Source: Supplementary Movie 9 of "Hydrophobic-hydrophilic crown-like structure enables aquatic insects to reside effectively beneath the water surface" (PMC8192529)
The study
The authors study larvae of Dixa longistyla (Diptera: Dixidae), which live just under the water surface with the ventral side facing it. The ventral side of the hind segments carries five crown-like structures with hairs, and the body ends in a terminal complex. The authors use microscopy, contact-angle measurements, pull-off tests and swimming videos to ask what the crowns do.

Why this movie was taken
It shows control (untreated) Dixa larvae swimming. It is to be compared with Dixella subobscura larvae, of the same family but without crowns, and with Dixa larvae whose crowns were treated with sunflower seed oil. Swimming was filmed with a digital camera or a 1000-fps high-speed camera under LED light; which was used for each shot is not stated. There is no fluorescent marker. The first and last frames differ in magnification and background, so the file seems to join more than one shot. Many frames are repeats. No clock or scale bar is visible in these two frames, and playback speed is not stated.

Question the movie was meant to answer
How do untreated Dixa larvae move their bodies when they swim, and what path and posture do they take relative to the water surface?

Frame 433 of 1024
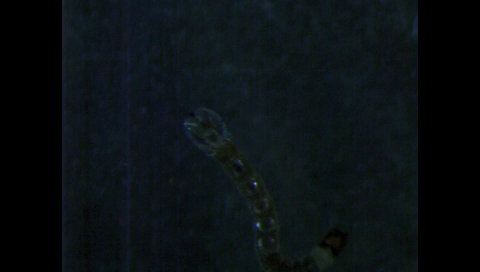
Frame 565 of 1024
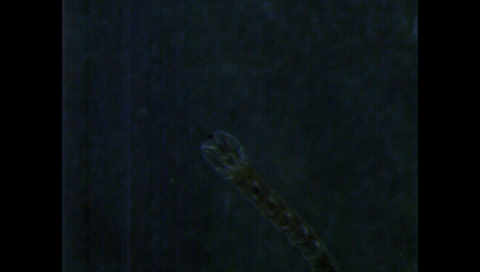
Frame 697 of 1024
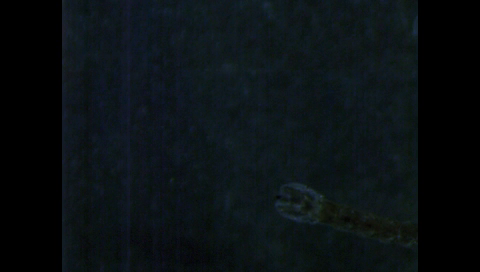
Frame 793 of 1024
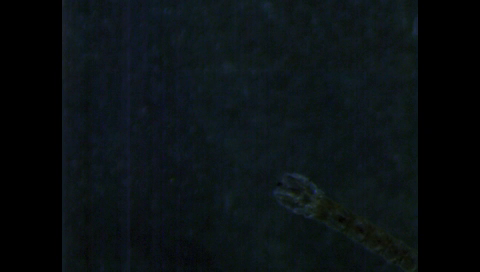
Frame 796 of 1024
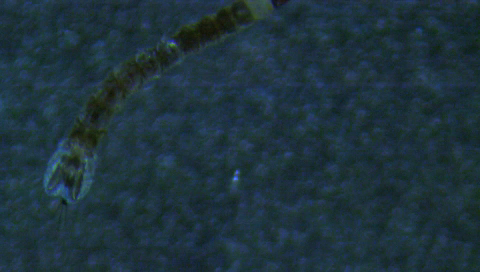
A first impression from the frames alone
Crown-like bright rims appear with each stroke and fade during the creep, so they may report load on the crowns. Seen: the marks are dull or absent before strokes (304-322, 796). They are bright during folds and recovery (351-433, bend at 614, 848-936), then fade as the body creeps (497-565, 965-1024). The notes blame lamp angle. In shot 4, however, fading seems to continue after about frame 975, when body shape and heading hardly change. Inference: the rims could be menisci around the crowns, steepened when the stroke pulls on the film and relaxing afterwards. That would make them an optical readout of crown load. Lamp angle remains a strong alternative, and trapped air or contact is not resolved.

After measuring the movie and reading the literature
Crown glints: load signal not demonstrated
Bright glints on the crowns of a surface-hanging midge larva do come and go during swimming, but lamp reflection from tilting segments is the likelier cause and the movie cannot show that they report pulling force.

Dixa larvae hang belly-up beneath the water film by five hairy crowns. The first reader saw bright rims on the crowns appear with each stroke and fade afterwards, and suggested they show crown load. The tests that would decide this (diffuse light, measured roll and pitch, measured load) cannot be run on this file, so the cause stays untested.

What is seen: brightening is clear in 2 of 3 strokes. In the second stroke of shot 3 only the bend lights up. In shot 4 all five tracked crowns brighten and dim while a fixed speck stays steady. They are not in unison: opposite changes occur in 10 of 26 steps.

For reflection from tilting segments: 3 of 5 crowns, in one larva and one stroke, dim strongly as they turn away from a heading of about -4 degrees. In shot 3 dull horizontal segments and a bright bend share one image. Rims shine at rest in Movies 1 and 10 and in Figs 5a and 6d; Movie 10's larva is oil-treated by its legend, so it is an imperfect control. Crownless Dixella also has moving glints on its tail complex, which also touches the surface.

Against that reading: C3 is weaker and C1 runs the other way. Pooled, heading (-0.33) is no better than speed (0.34). Heading alone predicts poorly with neighbouring frames excluded. From 959 to 1007 the hind body rotates under 0.6 degrees, yet C4 falls from 62 to 27 and C5 from 87 to 60; the other three hardly change. In shot 3, at the same heading, stroke and recovery exceed creep in the brightest windows of two heading bins. Movie 10's bright-pixel count rose after 1 of 2 movements. These may reflect roll, pitch or a relaxing film; I could not separate them.

For load: the film bends when the larva moves, and highlights grow beside a pulled crown. Against: in C4 and C5, the crowns with the late fade, brightness relates weakly to speed (0.31, -0.05) and acceleration (0.23, 0.00), although C1-C3 show some moderate values. The tracked mean is highest in slow recovery, but the fast sweep is blurred.

The paper reports surface curvature under the crowns but no glint time course in the parts I read; the nearest opened outside work takes force from motion and cites dimple-shape methods in water striders.

My reading, about 65% and inferred: lamp-dependent reflection governed by segment tilt. A film contribution is possible, about 30%; a usable load readout is unlikely, about 5%, and not shown.

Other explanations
1. Menisci steepened by load and relaxing. About 30% that they contribute appreciably; about 5% that brightness is a usable load readout. FOR: late fade of C4/C5; brighter stroke/recovery at matched heading in shot 3 (two bins); acceleration correlates moderately for C1 and C2 (0.42, 0.48) and speed for C3 (0.49); Movie 5 shows the surface bending during movement and Movie 7 shows highlights growing at a pulled crown; Movie 10 count rose after 1 of 2 movements. AGAINST: acceleration correlation is 0.23 and 0.00 and speed 0.31 and -0.05 for C4/C5, the very crowns with the late fade; pooled acceleration 0.20; highest tracked mean in slow recovery; rims bright at rest elsewhere. Speed and acceleration are only proxies for load.
2. Heading alone: rejected as a full account, though it may be a factor.
3. Exposure or repeated frames: rejected. Colour clipping flattens peaks.
4. Drift through uneven lamp light: late drift about 9 px, C1-C3 nearly steady; unlikely alone, not excluded.
5. Trapped air or change of contact: unresolved, about 5%. The paper reports air only at tip contact points in untreated larvae.

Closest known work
PMC8192529 (source, opened): nearest. Same: the animals, bright rims in stills, surface curvature under pulled crowns and during movement. Differs: no glint brightness over a stroke. Left as new: only the glint time course described here (5 crowns, one stroke, plus shot 3), with its cause untested.
PMC10655829 (opened, passages only): water strider rowing force; cites earlier work estimating force from surface-dimple shape and itself uses acceleration. Same: optical force estimate at a water surface. Differs: legs above water, no rim glints.
PMC3148060 (not opened, abstract only): air film on submerged Notonecta. Differs: no stroke or load signal.
PMC5316934 (not opened, abstract only): mosquito siphon lobes at the surface. Differs: no light signal.
Five searches returned no paper on moving Dixidae crown glints; this covers only open PubMed Central titles and abstracts.

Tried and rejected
Exposure and repeat-frame artefact: rejected. Heading-only prediction: failed in most crowns. Speed and acceleration as load proxies: weak to moderate, mixed by crown. Roll proxy from body edges: unusable, widths jump 6-43 px. Bright-pixel count in Movie 10: mixes tail, head and specks and saturates; rose after 1 of 2 movements. Midline fits failed at 851 and 857 and in several late shot-3 frames. Not done: tracking glints through the blurred 797-862 stage and a saturation-free measure; the original high-speed files would be needed.

